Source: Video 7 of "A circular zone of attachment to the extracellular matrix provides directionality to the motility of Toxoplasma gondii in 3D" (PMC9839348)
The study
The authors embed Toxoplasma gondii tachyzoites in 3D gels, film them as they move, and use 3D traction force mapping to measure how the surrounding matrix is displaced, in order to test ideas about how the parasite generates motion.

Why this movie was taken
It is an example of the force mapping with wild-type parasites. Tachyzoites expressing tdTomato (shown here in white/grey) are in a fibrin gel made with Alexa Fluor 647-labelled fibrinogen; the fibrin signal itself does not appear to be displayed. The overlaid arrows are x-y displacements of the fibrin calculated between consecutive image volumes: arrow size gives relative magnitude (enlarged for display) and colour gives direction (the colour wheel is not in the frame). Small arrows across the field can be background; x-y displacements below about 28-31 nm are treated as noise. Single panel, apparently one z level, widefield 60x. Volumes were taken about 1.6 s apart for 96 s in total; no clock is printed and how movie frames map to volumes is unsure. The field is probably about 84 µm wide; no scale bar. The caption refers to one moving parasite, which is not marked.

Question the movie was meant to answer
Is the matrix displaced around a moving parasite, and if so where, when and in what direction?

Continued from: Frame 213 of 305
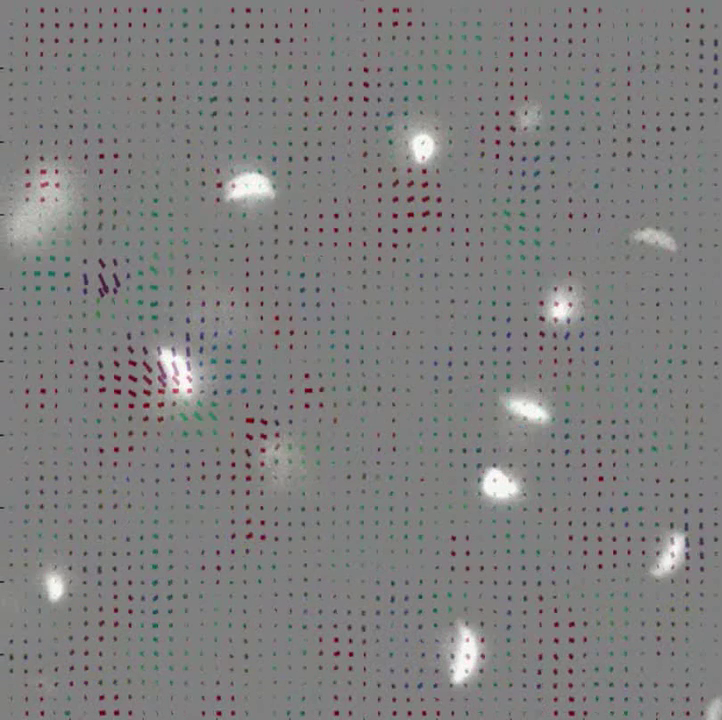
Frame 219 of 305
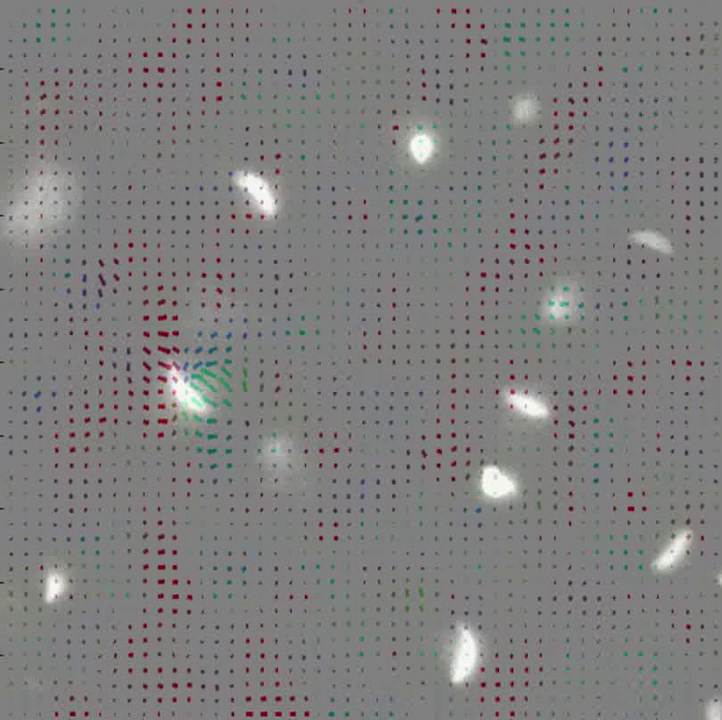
The glider is still pulling fibrin inward, now mostly from one flank and from behind, as its body slides through the zone of pull. It has advanced 2-3 µm and swung its leading end toward that flank, where displacements are now strongest and oblique to the body. Fibrin at the rear moves forward and fibrin ahead moves back more weakly, so this is the third successive time point of inward pull.

The vectors now meet in the trailing half instead of the leading half, yet the meeting point has stayed in the same place in the gel to within about 1 µm. The body has moved past it. That is what a grip anchored in the mesh should do: adhesins engaged in the front half hold the fibres while myosin carries the contact rearward along the advancing cell. Tilting could still blur the exact position.

The distant patch behind persists, weaker but still moving toward the glider, which makes a one-off tracking error less likely and coupling to the pull more plausible. A nearby crescent has rotated markedly without comparable traction.

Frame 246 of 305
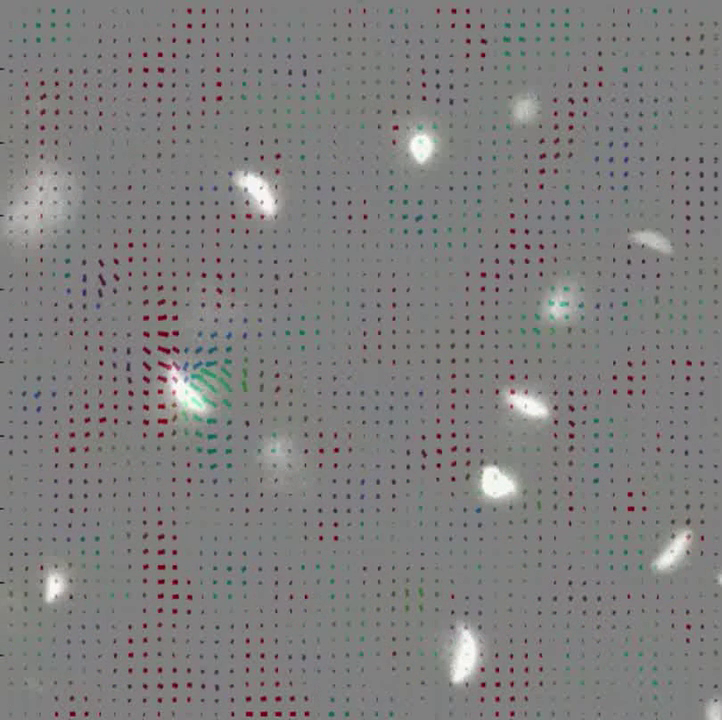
Neither the gliding tachyzoite nor its neighbours move detectably, and the fibrin displacements persist along with the weak background pattern. The movie is probably holding one time point again, so this is neither a stall nor a longer pull.

The held pattern does show where the opposing fibrin movements meet. About 2 µm ahead of the glider's trailing tip, on the body, their sense flips over only about 2-4 µm, so the mesh there is probably being locally compressed, or moved in depth. The boundary also extends beside and slightly behind the tip, where no in-focus body remains, so fibrin closing into space the parasite has just vacated could contribute. The strong oblique motion beside the body and the meeting point's fixed place in the gel still favour active traction at an anchored grip, although a one-step map cannot fully separate pulling from elastic closure.

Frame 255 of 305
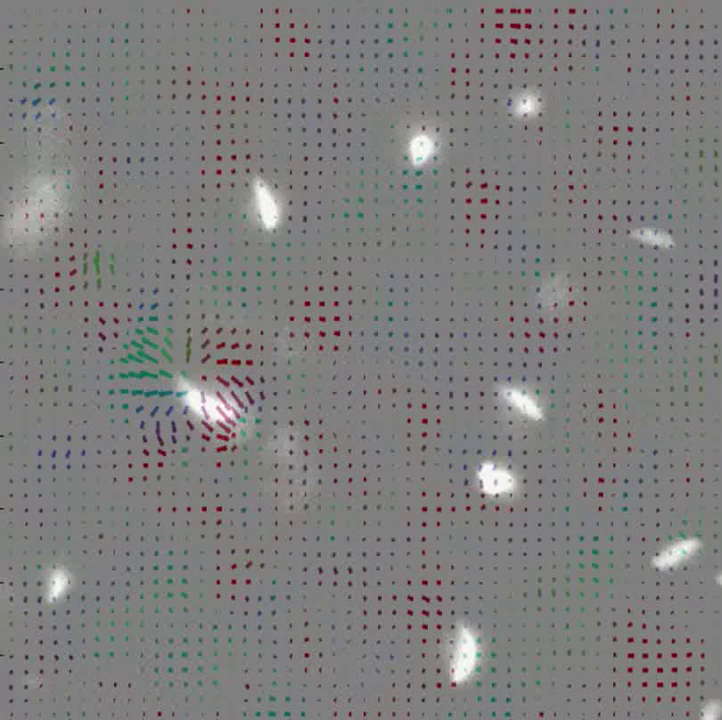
The fibrin around the glider has reversed and now moves outward, probably because the long inward pull has been released. The parasite's leading end has advanced about 4 µm but its trailing tip only about 2 µm, so it is also levelling into the plane or straightening. Fibrin at the rear, over the body and on both flanks has flipped sense, fanning out to about one body length.

This outward pattern centres near the trailing tip, within about 1 µm of where the inward vectors last met, while the body has moved on. That fits elastic recoil of fibres gathered at a gel-fixed site as the cell clears it. A cell pushing the mesh apart should centre displacement nearer its leading end, although forward motion beside the front may include drag. The reversal also weakens the idea that passive closure behind the parasite explained much of the convergence.

The distant patch has reversed too and now moves away from the glider, as it did in the first recoil. Coupling to the glider therefore looks likelier than an independent pull by the hazy parasite. Another crescent turned without comparable displacement.

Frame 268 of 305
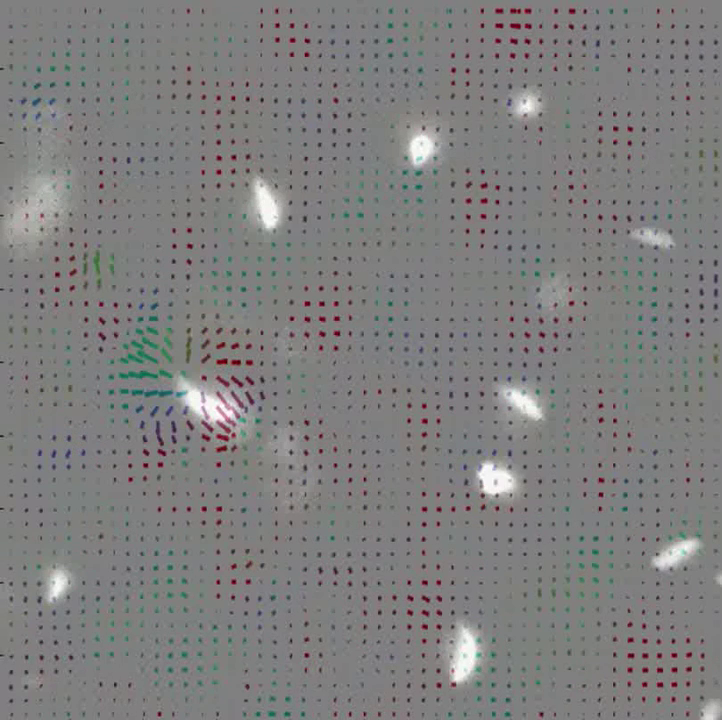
Neither the gliding tachyzoite nor its neighbours move detectably over this interval, and both the outward fibrin displacements and the weak background pattern persist. The movie is probably holding one time point again, so this shows neither a paused parasite nor continuing recoil.

The held pattern does help separate recoil from pushing. Fibrin moves strongly behind the glider's trailing tip, on both flanks and over the body, but just beyond its leading end the mesh is near background. A cell wedging fibres apart as it advances should displace fibrin most around that front, so release of fibres gathered near the trailing tip still fits better. Because the fan surrounds that site, unlike the one-sided patches earlier, the preceding grip probably engaged fibres around much of the body. The quiet fibrin ahead also gives no in-plane sign that a new grip is loading there, although contacts above or below could be missed.

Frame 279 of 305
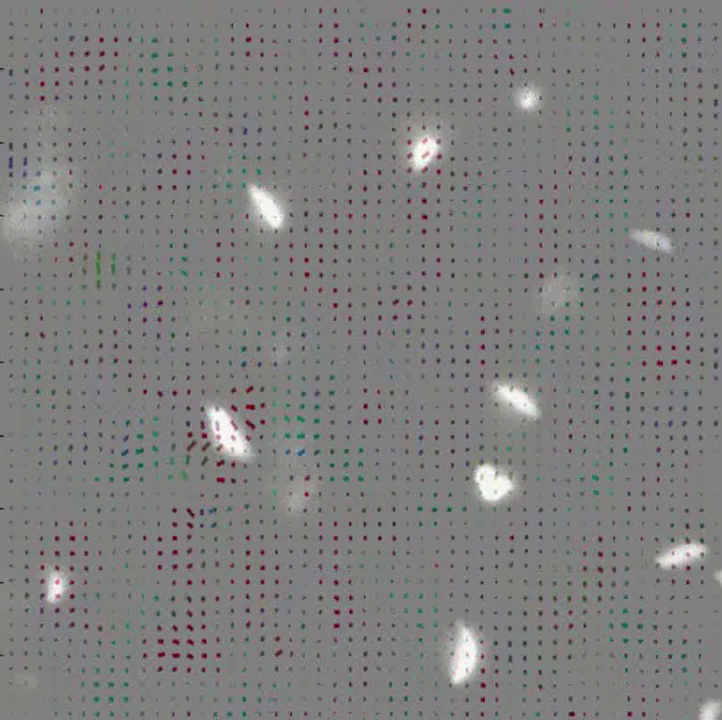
The glider keeps advancing while the fibrin at the site of its last pull goes quiet, so the strong recoil was brief and has finished or slowed below detection. The trailing tip has moved about 5 µm and the leading end about 4 µm, so the rear has caught up with the front as the body turned. It has now slid about 4 µm clear of the site where the outward fan was centred.

Only weak displacements remain beside the cell. Fibrin over the body and close on one flank moves partly forward, which fits drag from the moving surface or residual recoil. On the other flank it moves mainly sideways, in toward the body, which could be a weak one-sided pull. A patch farther out opposes the forward motion, but it barely exceeds patches in empty gel. Sizeable advance with little deformation again suggests that thrust and matrix displacement are not tightly linked.

The distant patch keeps its place and still moves away from the glider, although the glider's own pattern has collapsed. Because it has reversed with each earlier pull and release, slow recovery of fibres linked to the glider remains plausible, but the hazy parasite or a local tracking error could also explain its persistence.

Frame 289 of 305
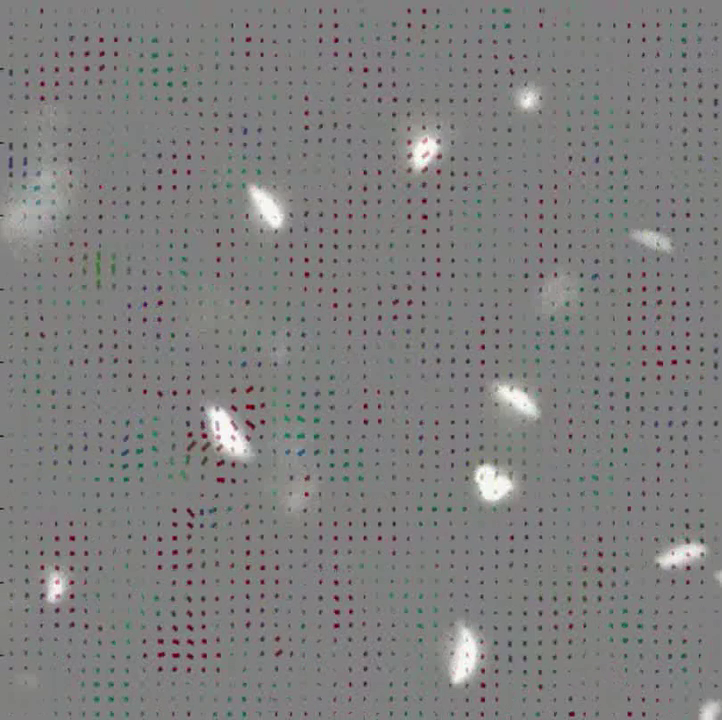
Neither the gliding tachyzoite nor its neighbours move detectably, and the fibrin displacements persist along with the weak background pattern. The movie is probably holding one time point again, so this shows neither a stalled parasite nor sustained drag.

The held pattern does qualify how much of this the cell is causing. Weak patches moving backward lie about one body length out on both flanks, opposite to the partly forward motion close to the body. They could be mesh shifting back to balance fibrin carried along by the cell, or the edge of a weak grip around it. However, patches in empty gel, including one well behind the glider, are as strong, so they may simply be noise. Only the displacements touching the body are convincingly the parasite's own, and they remain much weaker than in the preceding recoil.

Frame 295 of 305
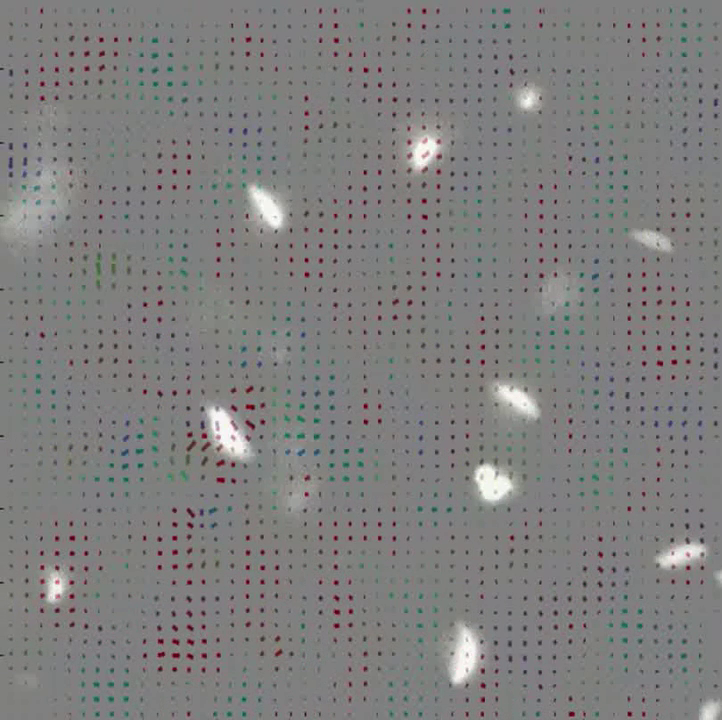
Neither the gliding tachyzoite nor its neighbours move detectably, and the fibrin displacements persist along with the weak background pattern. The movie is probably still holding the same time point, so it cannot show whether the glider is advancing, pausing or loading a new grip.

The held pattern calls for caution about motion "over the body", which I have used as evidence of drag. A tachyzoite's interior contains no fibrin, so vectors overlapping the cell probably come from mesh just above or below it, or from averaging with fibrin at its edges. Two shorter, probably tilted parasites also carry slightly raised vectors over their bodies, with little coherent response around them. These could be weak traction directed partly in depth, but they are no larger than patches in empty gel. For the glider, the displacements just outside its flanks are therefore the firmer evidence that it is moving the matrix.

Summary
Toxoplasma tachyzoites, in the standard model, glide when myosin A drives actin rearward beneath the membrane and adhesins pass that force to the matrix. Here one tachyzoite travelled about 24 µm, roughly three body lengths, through fibrin. Most other cells tilted or turned nearly in place, and one crescent did not move.

The gel was quiet around the glider at frames 1-24. Fibrin moved strongly inward at frame 36, reversed by frame 66, and was quiet at frame 96 although the cell had advanced. Fibrin on one flank was then drawn forward and inward (126-153), followed by inward pulling from several sides over three successive time points (156-246). The pattern reversed to outward at 255, and weaker displacements remained at 279-295.

The movie holds each of ten time points for about 30 frames. If it spans 96 s, the first pull appears near 11 s, the reversals near 21 and 78 s, and mean speed is about 0.25 µm/s. If the steps are consecutive 1.6 s volumes, the cell moves about 1.6 µm/s. Tachyzoites in Matrigel average about 0.6 and peak near 2 µm/s (PMC3906025), so speed does not settle which is right.

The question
Yes, the moving parasite displaces fibrin. Where is clear: displacement stays mostly within about one body length of the glider, and comparable patches are absent around other in-focus cells (36, 91, 156, 246, 255). When is fairly clear: it comes in episodes separated by near-quiet advance (96, 279).

Direction is clear within the plane, because each arrow starts on a regular grid point and runs away from it. Fibrin converges on the parasite (36, 156-246), and the later outward motion starts close to where it had converged (66, 255), as elastic recoil should. The study's 3D map of the frame 36 time point shows fibrin above and below moving inward as well, and a second mapped parasite in the study shows the same convergence. Otherwise only x-y motion is shown, time points between displayed ones may be missing, and one glider cannot show how common this is.

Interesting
1. From 186 to 255 the centre of the displacement stayed at one place in the gel, within about 1 µm, while the parasite moved through it, so the centre passed from the front half of the body to the trailing tip. It was inward until the tail neared it, then outward. This fits a gel-anchored ring of adhesions that is released as the rear clears it. Fairly confident of the geometry, less of the ring, since no adhesin is labelled and no waist is resolved there. Test: image a labelled adhesin or actin alongside 3D displacement, and compare parasites lacking MIC2 or myosin A.

2. The glider advanced with little detectable fibrin displacement (96, 279), so thrust and matrix deformation may be loosely coupled, with large pulls reserved for tight mesh. Moderately sure; missed volumes or motion in depth could explain it. Test: fast 3D force maps across fibrin densities, scoring local pore size.

3. Several cells changed tilt or orientation without comparable fibrin displacement (one crescent between 156 and 246), perhaps pivoting within a fluid-filled pocket or through weak traction. The reorientation is clear, its cause is not. Test: inhibit actin or myosin. If reorientation persists, the motor is not needed.

